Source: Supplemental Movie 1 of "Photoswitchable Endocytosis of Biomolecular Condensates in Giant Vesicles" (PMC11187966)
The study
The authors make giant unilamellar vesicles (GUVs), cell-sized synthetic lipid compartments with no living cells involved, that contain azo-PC, a phospholipid whose azobenzene group switches from trans to cis under UV and back under blue light. They use light to test how such membranes behave, alone and in contact with droplets of the soybean protein glycinin.

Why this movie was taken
It is part of the basic description of the vesicles alone, with no protein droplets added. The GUVs are POPC:azo-PC 1:1, with sucrose solution inside and isotonic sodium chloride solution outside. Green is the membrane dye Atto-647N-DOPE (0.1 mol%). Single-panel confocal cross-sections of a field with several vesicles; the sample is exposed first to UV (365 nm), then to blue light, and on-screen labels mark when each is on. The printed clock runs from 00:00 to 02:03 (read as min:s) over 96 frames, about 1.3 s apart on average. Scale bar 50 µm.

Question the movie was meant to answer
Do the size, shape or internal appearance of the vesicles change under UV or blue light, and if so, how and how quickly?

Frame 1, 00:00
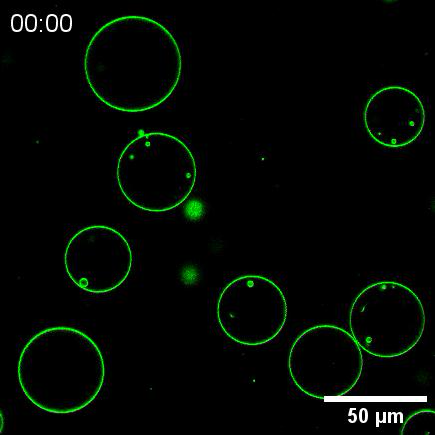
These are synthetic giant vesicles, each a single closed bilayer of POPC and azo-PC in equal parts around a sucrose solution. Water crosses the bilayer readily, but sucrose and salt hardly do, so isotonic saline outside should hold each vesicle's volume nearly fixed over two minutes. Membrane area is the quantity light can change. In other azo-PC bilayers, UV bends the straight trans azobenzene tail into cis, so each lipid occupies more area and the membrane becomes softer; blue light largely reverses this. Extra area around a fixed volume must go somewhere: into undulations, a non-spherical shape, or buds and tubes. The experiment asks which, and how fast.

No light label is showing, so azo-PC is presumably mostly trans, since the red light that excites Atto-647N should barely switch it. The vesicles, about 29 to 46 µm across, have smooth circular outlines, so they have little spare area and visible undulations are suppressed. Several already hold small membrane-bound vesicles or bright specks, many near the wall, while others look empty. These inclusions probably formed during preparation; one section cannot show whether any remain tethered to the outer membrane. They are the baseline for judging any new internal structures.

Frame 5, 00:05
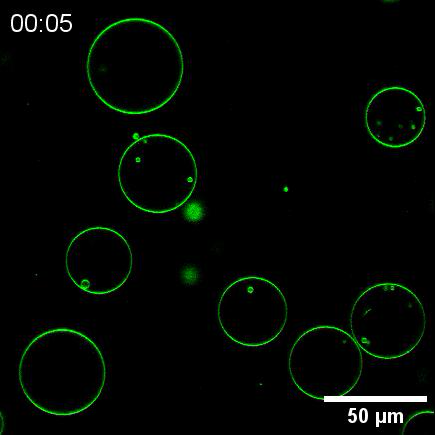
The vesicles are still at their resting state: no light label is on, and every outline stays circular with the same diameter to within measurement error. With no imposed trans-to-cis switch, azo-PC supplies no extra area, and the sucrose and salt hold each volume steady.

Only the small inclusions move. In the vesicle with a bead on its outside, one inner vesicle about 2 µm wide shifts roughly 2 µm in five seconds, as Brownian motion predicts for that size in watery solution, so it is either free or only loosely tethered. A small ring that comes into view near the wall of the smallest vesicle, and a thread that fades from another, probably crossed the optical section rather than forming or dissolving. New inclusions after UV must therefore exceed this traffic to count as a response.

The dye signal drops abruptly in the lower vesicles in the last frame only, without a shape change; whether this marks illumination starting mid-scan is uncertain.

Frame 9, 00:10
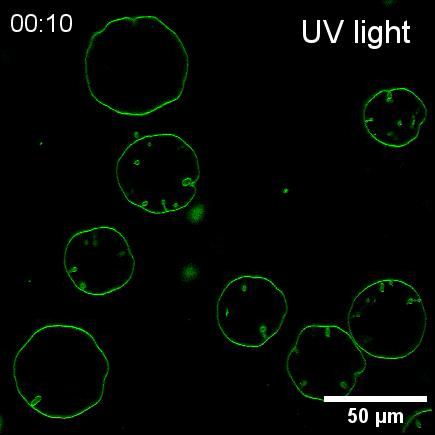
UV has switched azo-PC from trans to cis, and the bilayer gains area faster than the vesicles can smooth it out. Outlines are taut circles through 00:07. At 00:09, with UV just on, the two lowest vesicles ripple while those above stay round, as expected if UV began partway through a top-to-bottom scan. The response therefore starts well within one frame. By 00:10 nearly every vesicle undulates; the upper of the touching pair stays smooth, but its section has already widened from about 36 to 38 µm.

The excess area also goes inward: buds and short necked tubes join the walls, even in the lower-left vesicle that looked empty, so this exceeds the earlier inclusion traffic. Inward bending probably reflects curvature favoured by unlike solutions across the bilayer, sucrose inside and salt outside; sodium and sugar asymmetry can create such a bias in other vesicles (PMC6081385). The lower-left section widens from about 41 to 45 µm and most others widen by 1 to 3 µm, so slackening is general; vesicles weighted by dense sucrose may flatten and spread, so this need not mean volume gain.

The dimming at 00:05 was probably not UV onset, since the vesicles kept their size and stayed circular for several more scans.

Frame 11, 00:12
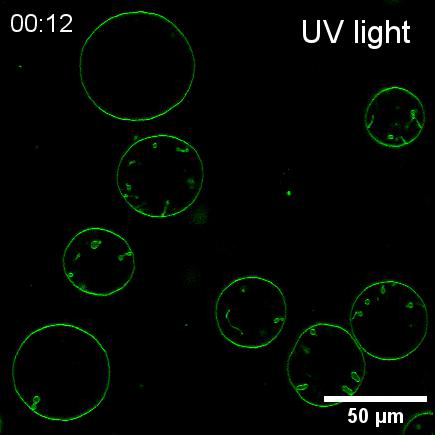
The vesicles are moving from violent rippling to a calmer shape, with much of the UV-created area now housed in inward tubes and buds. By 00:11 the dents and ripples have mostly relaxed, and by 00:12 the outlines are nearly smooth, though UV is still on. Trans-to-cis switching has probably approached its steady state, so area is no longer arriving faster than the bilayer can redistribute it.

The tubes persist and remodel: one rooted in the wall lengthens from about 5 to 7 µm, and the elongated bud in the lower-left vesicle narrows into two linked beads. Such necks fit a membrane that favours inward curvature, which would also draw slack from the wall. The 14 µm thread in the central vesicle may have grown or swung into the section.

The topmost vesicle's section widens from about 50 to 56 µm. Flattening, or a section now nearer its equator, explains this better than swelling, because isotonic saline provides little drive for water entry.

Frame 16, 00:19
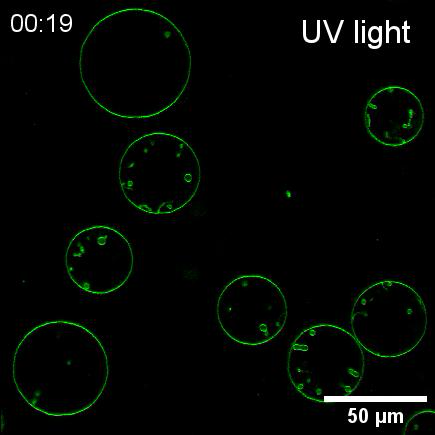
The vesicles are settling into near-spheres while UV stays on, as the outer bilayer gives up its remaining slack. Outlines slightly oval or wavy at 00:12 become smooth circles, mostly by 00:16: the vesicle below the topmost goes from about 41 by 40 to 39 µm across, and the lower of the touching pair from 38 by 41 to 37 µm. With volume nearly fixed, this fits area passing from the wall into inward buds and tubes, which would restore some tension. Water loss is less likely in isotonic saline.

The stored membrane persists. Stubby tubes about 7 µm long still project inward in that lower vesicle, and a wall-rooted tube in another bends. Rings about 4 µm wide sharpen where blurred membrane lay, so they probably drifted into section. The central thread shrinks to a point, through tilting or retraction.

The topmost and lower-left sections remain wider than before UV, so flattening or a section nearer the equator is still possible there.

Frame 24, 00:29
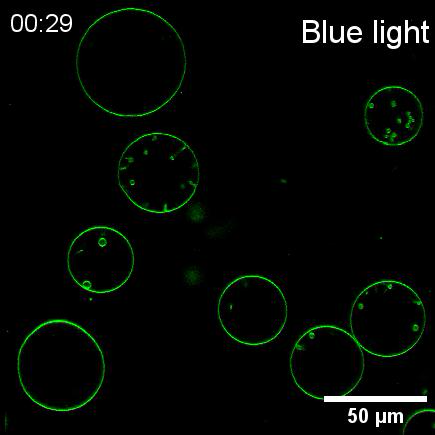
Blue light is switching azo-PC back from cis to trans, and the shrinking bilayer appears to draw its stored membrane back into the wall. Until 00:28, under UV, buds and tubes lingered, bending and beading. At 00:29 the lower vesicles clear abruptly: the lower of the touching pair loses most of its stubby tubes, and the lower-left vesicle all visible inclusions. Drift out of section could remove one structure, but hardly so many within a frame.

The two 4 µm rings in the vesicle above the lower-left one remain, perhaps because they are sealed off or have necks too narrow to reopen. Upper vesicles keep their tubes, probably because blue began after the scan had passed them, as UV did.

The lower-left section narrows from about 46 to 42 µm, its pre-UV width, which fits reversal of flattening better than water loss. Its wall dented gently at 00:20 and 00:25, so my earlier "settled" spheres still had some slack there.

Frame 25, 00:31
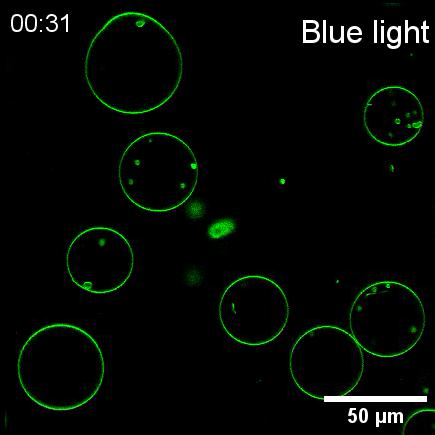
The blue-driven cis-to-trans return has now reached the upper vesicles, whose shrinking bilayers reclaim their stored membrane about one scan after the lower ones. The vesicle below the topmost loses all its wall-rooted tubes within two seconds, leaving five compact beads inside a smooth circle that narrows only from about 39 to 38 µm. This supports a mid-scan start of blue light. The beads are probably sealed or narrow-necked buds, or tubes that have contracted.

The topmost section narrows from about 53 by 53 to 47 by 49 µm, near its pre-UV width. Reversal of flattening, or a shifted section, explains this better than water loss. Its egg-like outline, with a shoulder near a bud, suggests it is still relaxing. The lower-left vesicle rounds from about 42 by 44 to 42 by 42 µm.

Retrieval is incomplete: the small upper-right vesicle keeps several inclusions, and thin threads show in the central vesicle and the upper of the touching pair, perhaps drifting into section.

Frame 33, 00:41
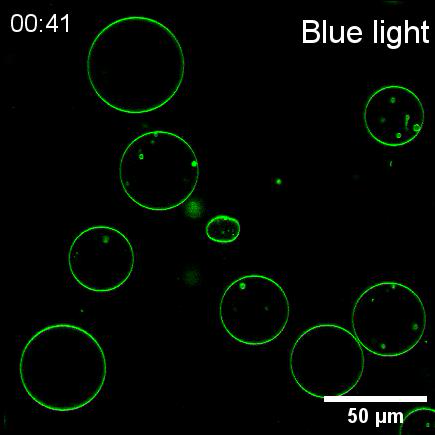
Blue light has nearly finished taking back the spare membrane, and two vesicles now end up smaller than they began. By 00:32 the topmost vesicle has lost both its shoulder and the nearby bud and become a circle about 47 µm across, which it keeps to 00:41, so fast area loss is over within about three seconds of blue onset, presumably as azo-PC reaches its blue-light steady state.

At 00:32 the vesicle above the lower-left one narrows in a single frame from about 32.0 to 31.3 µm, and the upper of the touching pair from 36.2 to 35.4 µm. Both had already returned to their pre-UV widths, and both keep the smaller size to 00:41 while their neighbours do not change. If the sections are near the equator, each lost roughly 7% of its volume. A contracting wall that cannot recover all its stored membrane would become tense, and a brief pore could then release some lumen, as it does in swollen vesicles elsewhere (PMC4197780). No pore is seen, and a vertical jump could also narrow a section.

In the first of these vesicles, the wall-side ring was pressed flat against the wall at 00:31 and is gone by 00:32, which fits late reabsorption, although expulsion or drift remains possible.

Remaining beads and the central thread come and go by drift. The small oval vesicle changes from a filled patch to a 16 by 12 µm ring, most simply by moving into section; its non-circular outline suggests excess area.

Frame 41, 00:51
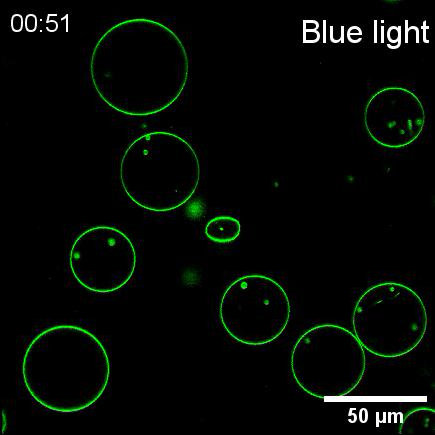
The blue-lit vesicles are holding a steady state: azo-PC supplies no visible new area change, and the large walls stay tight circles, the topmost about 47 µm and the lower-left about 42 µm across. Both shift by less than 2 µm without deforming, so they are simply drifting. The two vesicles that narrowed abruptly do not regain their width, so that loss was not a passing fluctuation.

Leftover inclusions still trade places in the optical section. A blurred bead appears in the lower of the touching pair, which had looked empty, so its clearing at blue onset may not have been complete. In the vesicle above the lower-left one, a body comes into focus at the wall, about 15 µm from where the ring vanished at 00:32. That is farther than a free body of this size would usually diffuse in about 15 seconds, so it need not be the same ring and does not settle whether that ring was reabsorbed. Thin threads persist in the upper of the touching pair, so some tubes resist retrieval for over 20 seconds.

The small oval vesicle rounds slightly, then flattens to about 17 by 12 µm. A wall this deformable probably still has spare area and low tension, though tumbling through the section could contribute.

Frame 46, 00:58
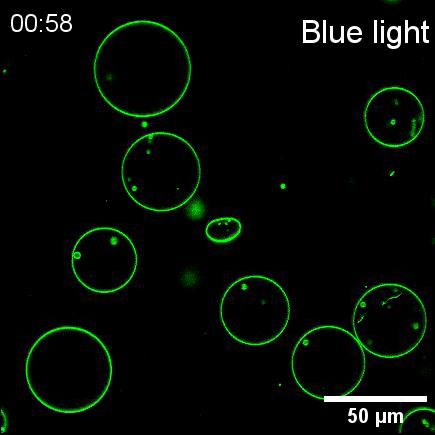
The vesicles stay at their blue-light steady state: the large walls remain tight circles, still about 47 µm across in the topmost and 42 µm in the lower-left, so azo-PC is adding or removing no detectable area.

The leftover membrane keeps moving inside them. In the upper of the touching pair, short thread fragments give way to a wavy thread about 10 µm long, and another appears near the opposite wall. Growth is unlikely without new area; flexible tubes bending thermally into the section fit better. Their survival nearly 30 seconds into blue light suggests tubes that are detached or held by favoured inward curvature.

The vesicle below the topmost gains two beads near its wall by 00:58, probably by drift. Above the lower-left vesicle, the wall-side body sharpens into a ring, so it is a hollow compartment that has come into focus.

The small oval tilts but stays about 17 by 12 µm, with specks moving inside it, consistent with lasting spare area.

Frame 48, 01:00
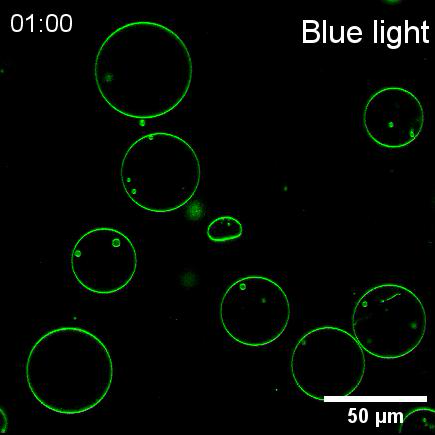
The large vesicles remain at their blue-light steady state. Their walls keep the same diameters and stay circular, so the dimmer dye signal at 01:00 does not indicate lost membrane or a new azo-PC switch.

The small oval vesicle shows the clearest change: its lower wall flattens and bows slightly inward, leaving a dome about 16 µm wide. At fixed volume a taut sphere could not do this, so the vesicle probably has spare area and low tension, and is fluctuating or turning rather than losing water.

In the upper of the touching pair, the wavy thread straightens within about a second and then bends slightly, while the opposite one fades. Thermal bending through the section explains this without growth or retraction.

Above the lower-left vesicle, the inner body resolves from a filled spot into a ring about 4 µm wide, alongside the slightly smaller wall-side ring. Both are hollow, so closed or narrow-necked compartments persist 30 seconds into blue light.

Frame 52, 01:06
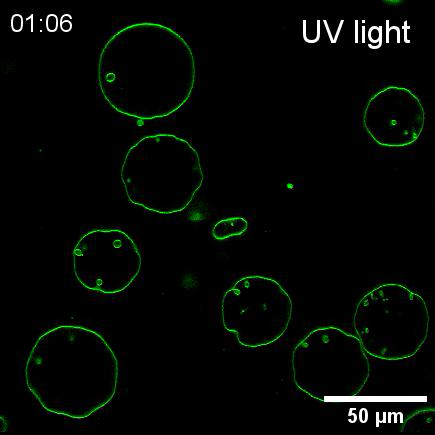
A second UV pulse has pushed azo-PC back to cis, and the bilayers again gain area faster than they can smooth it out. The walls stay circular under blue light through 01:04. At 01:06, with UV on, the topmost vesicle is smooth except for its lower wall, while vesicles further down the scan ripple and bud. This suggests that UV began as that vesicle was being scanned, so the response takes well under a second.

Excess area turns inward again. The lower-left vesicle, empty under blue light, holds two blurred bodies, and the central vesicle's wall folds in at two places, one beside a bead. The lower-left section widens from about 42 to 45 µm, as in the first pulse. Repeating the response implies a reversible switch rather than membrane damage.

The small oval narrows to about 17 by 9 µm with a slight waist, consistent with more spare area. In the upper of the touching pair, wall-side beads replace the thread, which may have beaded or left the section. The topmost vesicle's inner ring sharpened before UV, so it drifted in.

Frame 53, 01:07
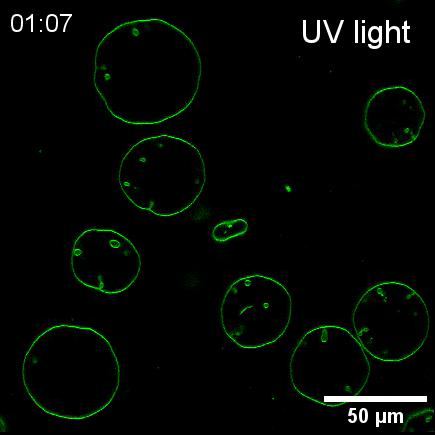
Within about one scan the vesicles pass from rippling to storing their UV-created area in buds and tubes, repeating the first pulse's sequence. The topmost vesicle, nearly smooth at 01:06, now carries a broad dent, and its section widens from about 47 to 52 µm. This supports UV having begun mid-scan, and flattening of a slack vesicle explains the widening better than swelling. In the vesicle below it, ripples give way to a smoother wall with a sharp inward notch bearing a stubby bud.

In the central vesicle, both wall folds have opened out, leaving blurred bodies beside the wall, so the folds probably became buds, though one section cannot show their necks. In the lower of the touching pair, a bead near the wall is replaced by a bud about 7 µm long at the wall.

Above the lower-left vesicle, an inner ring becomes oval, perhaps because its own azo-PC has switched and slackened it. The central vesicle's curved thread may have grown or swung into section.

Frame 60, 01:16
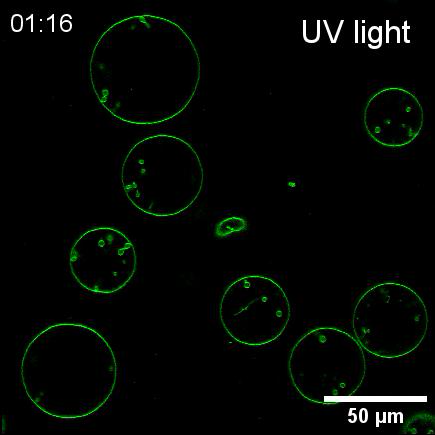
While UV stays on, the vesicles move the area gained by cis azo-PC out of their walls and into inward buds and tubes, restoring taut circles. The dents and sharp notch open out first, by about 01:08, and slower ovals round up by about 01:13. The vesicle below the topmost goes from about 43 by 39 to 39 by 39 µm, and the lower of the touching pair from 39 to 37 µm. The topmost and lower-left sections reach about 53 and 46 µm, as in the first pulse. The response therefore repeats, but the two vesicles that narrowed at the end of the first cycle settle smaller than they did in the first pulse, by about 0.8 µm above the lower-left vesicle and 0.4 µm in the upper of the touching pair, as expected if they had lost some volume.

The stored membrane then remodels. Above the lower-left vesicle, a tube at the wall goes from smooth to two linked beads about 6.5 µm long, which fits a preference for inward curvature. In the topmost vesicle, some stubby wall tubes give way to beads. In the lower of the touching pair, the long bud becomes a 4 µm rounded body at 01:16, either by contracting or by turning end-on.

The central thread kinks, then straightens to about 15 µm, probably by thermal bending into section. The small oval blurs, by tilting or leaving focus.

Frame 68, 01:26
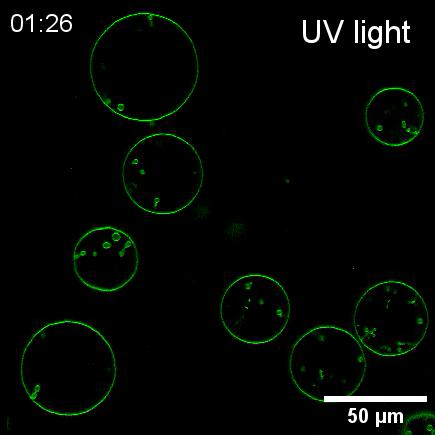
The vesicles are past the fast UV response, but their walls are still giving up a little area. Outlines stay smooth circles while the topmost section eases from about 52.9 to 52.5 µm and the one above the lower-left from 31.4 to 31.0 µm; the lower-left holds at 46 µm. No such narrowing followed during blue light. Slow passage of slack into buds and tubes would explain it, although one plane cannot show where the membrane goes. In the upper of the touching pair and the small upper-right vesicle, more beads do come into view.

Several structures show their connections. In the vesicle below the topmost, a thin stalk at the lower wall comes to carry a hollow bead, reaching about 7 µm inward by 01:20; later its base is out of section or hidden. The wall-linked pair of beads above the lower-left vesicle keeps its narrow neck throughout, so such constrictions can last at least ten seconds without visibly separating. A similar two-bead structure appears at the lower-left wall by 01:25, probably by turning into section.

In the upper of the touching pair, small beads cluster near the wall, perhaps a folded, beaded tube. The central thread is reduced to fragments by 01:20, more likely leaving the section than being reabsorbed while UV is on. The small oval fades to a blur, which fits drifting out of focus.

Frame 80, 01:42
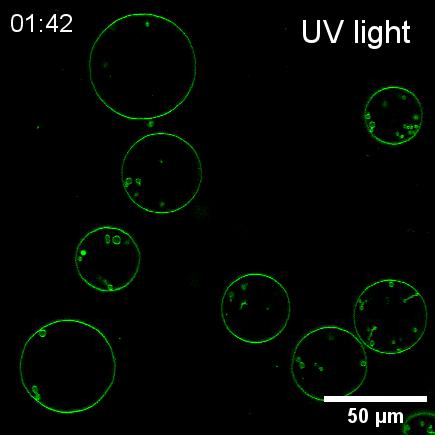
The vesicles stay smooth and circular under UV while their walls narrow very slowly: the topmost eases from about 52.2 to 51.9 µm and the small upper-right vesicle from 28.1 to 27.6 µm, with the lower-left near 46 µm. The fast azo-PC response is long over, so this is probably residual slack still passing into stored membrane, which keeps moving and bending inside them.

Several structures still look wall-rooted. In the upper of the touching pair, the bead cluster disperses and a straight tube about 7 µm long now reaches inward from the wall. The lower-left vesicle keeps its linked beads, and a second, blurred body elsewhere at its wall sharpens into a ring, probably by entering the section.

Above the lower-left vesicle, one inner ring stays round while its neighbour becomes an oval about 4.5 by 2.5 µm that turns. It is probably a slack inner vesicle with spare area of its own. The wall-linked bead pair there loses its inner bead from view by 01:31, then disappears; drift or turning out of section is likelier than reabsorption under UV. A filled, bright body appears by 01:34, perhaps densely folded or multilayered membrane.

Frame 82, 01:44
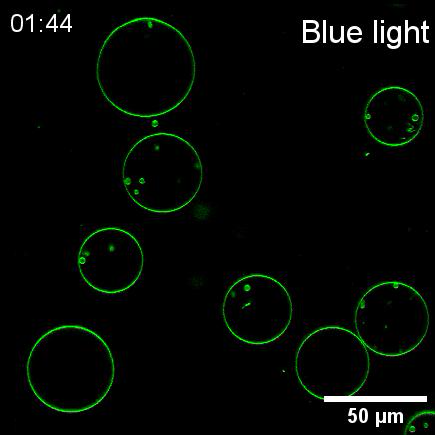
A second blue pulse has returned azo-PC from cis to trans, and the shrinking bilayers take back their stored membrane, again one scan earlier in the lower vesicles. At 01:43 the lower-left vesicle has lost its linked beads and wall-side ring; it is briefly taller than wide (about 43 by 45 µm) with a shoulder, then a 42 µm circle by 01:44. The topmost is unchanged at 01:43, then narrows from about 52 to 48 µm. Both come close to their earlier blue-light widths, so the cycle repeats, and reversed flattening still explains this better than water loss.

The touching vesicles lose most tubes and beads, including the upper one's straight wall tube. The vesicle below the topmost keeps compact beads, and threads persist in the central and small upper-right vesicles, so retrieval is again incomplete.

Above the lower-left vesicle, a wall-rooted tube disappears at blue onset, while the round and oval rings give way to two smaller, blurred bodies, one of which is still there at 01:44. They may be buds that have lost most of their membrane, slack inner vesicles rounding up as their own azo-PC contracts, or bodies moving out of focus; complete reabsorption is not shown.

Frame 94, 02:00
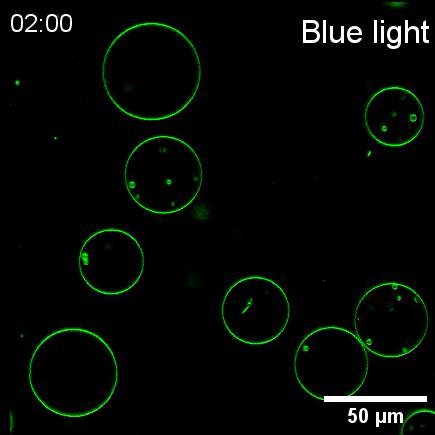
The fast blue response is over, but three vesicles then change size abruptly, each on its own. The vesicle below the topmost drops from about 38.2 to 37.2 µm at 01:45 and the central one from 33.3 to 32.4 µm at 01:48. Both stay round and keep the smaller size, below their widths during the first blue period. If the sections are near the equator, each lost roughly 7 to 8% of its volume in about a second. As with the two vesicles that narrowed at 00:32, a wall tightened by blue light may have opened a brief pore and let lumen escape, though no pore is visible and a vertical jump is possible. The lower-left section instead widens from about 41.8 to 42.7 µm at 01:49; slight slackening and flattening, or a vertical shift, could do this. Neighbours do not change in the same frames, so refocusing does not explain the steps. The topmost holds about 47 µm and drifts about 3 µm without deforming.

The lower-left vesicle looks empty throughout, consistent with its bilayer having reabsorbed nearly all its UV-made buds. The small upper-right vesicle loses its tangled threads by 01:47, leaving compact beads; late retrieval, beading or drift could each explain this. A bead sharpens by 02:00 in the lower of the touching pair, so its clearing was again probably incomplete. The central thread extends from about 5 to 8 µm, more likely by turning into section than by growth.

Above the lower-left vesicle, the wall-side ring and its smaller neighbour give way by 01:57 to a compact two-lobed body, probably by clustering or overlapping.

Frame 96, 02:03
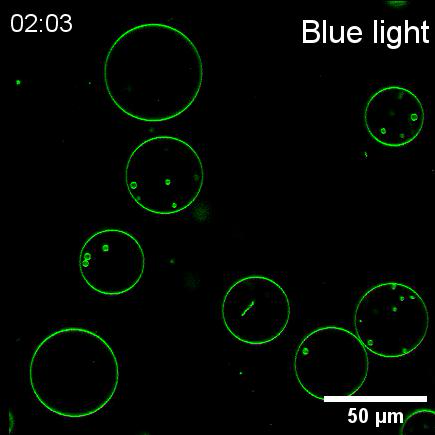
The vesicles end the movie in their second blue-light steady state: the large walls stay circular, about 47 µm across in the topmost and 42–43 µm in the lower-left, and azo-PC yields no detectable area change. The vesicles that narrowed abruptly have not recovered, the central one still being about 32.4 µm across. The slight shift of the topmost is drift without deformation.

Above the lower-left vesicle, the two-lobed body resolves into two touching rings about 3 µm wide, so these compartments had clustered or overlapped rather than fused. The faint blur present there since blue onset sharpens by 02:01 into a third hollow ring, almost certainly by moving into section. At least one compartment therefore outlasted the disappearance of the UV-time rings.

The central thread breaks into curved pieces at 02:01, then reappears as one nearly straight thread about 9 µm long at 02:03. A flexible tube bending thermally through the section explains this better than scission and rejoining. About 20 seconds into blue light, it remains unretrieved, perhaps because it is detached from the wall.

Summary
These vesicles convert a light-driven change in lipid shape into membrane remodelling. UV switches azo-PC to cis, which takes up more area in other bilayers, by up to about 20% in giant vesicles rich in azo-PC (PMC10625111). If volume is held nearly constant by sucrose and salt, the added area must deform the membrane. The vesicles were smooth circles until UV came on at 00:09. Most then rippled within a scan and nearly all sections widened; by about 00:16 the walls were mostly smooth again, with buds and tubes projecting inward. Blue light at 00:29 shrank the membrane area. Many inward structures vanished within one to three seconds, with upper vesicles following lower ones because the light changed mid-scan.

UV at 01:06 and blue light at 01:43 repeated the cycle. The topmost section widened from about 47 to 52–54 µm and the lower-left from 41 to 46 µm, and both narrowed again under blue light. Flattening explains this better than swelling. The cycle was not perfectly reversible: after blue light four vesicles each narrowed by 0.7 to 1 µm in one frame and stayed smaller. Some beads, rings and threads remained at 02:03.

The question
Yes. UV makes the vesicles ripple and bud inward, and blue light largely reverses this. Visible shape responses begin within about one 1.3 s frame; walls take several seconds longer to smooth under UV, but only about one to three seconds under blue. The evidence is clear for timing and shape (00:09–00:16, 00:29–00:32, 01:06–01:13, 01:43–01:44) and for repetition over two cycles. It is partial for size: most sections widen briefly under UV, but the lasting widening is about 11–15% in the two largest, 3–5% in two others and about 1% or less in the rest, and one optical plane cannot give area or volume. Dye brightness also steps without any shape change (00:05, 01:00), so it is no measure of area. The lower-left vesicle shows internal change best, looking empty at 00:00, bearing linked beads at 01:26 and empty again at 02:03. Drift through the section limits tracking of single inclusions.

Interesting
1. The slack membrane is stored mainly inward, whereas pure azo-PC vesicles in an earlier study budded outward (PMC10625111). Unlike solutions, sucrose inside and salt outside, could favour inward curvature. The direction is well supported; the cause is a guess. Swapping the solutions, or matching them, should reverse or weaken the bias.

2. Some vesicles narrow suddenly and lastingly after blue light: two at 00:32, one at 01:45 and one at 01:48. Their neighbours do not change in the same frame. The narrowing is measured with confidence; its cause is a guess. If each section lies near the equator, about 6–8% of the volume was lost, perhaps through a brief pore in a wall tightened while some membrane stayed locked inside. Earlier azo-PC vesicles showed no leakage over repeated switching (PMC10625111). A dye in the lumen, with fast z-stacks, would separate leakage from a vertical jump.

3. Some threads and beads outlast about 20 seconds of blue light, including the central thread at 02:03. They could be detached, held by narrow necks, or older than the first UV pulse. Survival is fairly certain, though identity is not. Bleaching the dye in a thread to see whether it refills from the wall would test for a connection.

4. The two largest vesicles widen most, and their walls also appear sharper under UV, as expected if a plane below their equators cuts nearer the equator once they slacken and flatten under dense sucrose. Treated as a spheroid at fixed volume, widening from 47 to 52 µm would need only about 2% excess area, so it would not measure the full area gain. I am moderately confident. Side-view imaging, or density-matched solutions, would separate flattening from swelling or a shifted section.

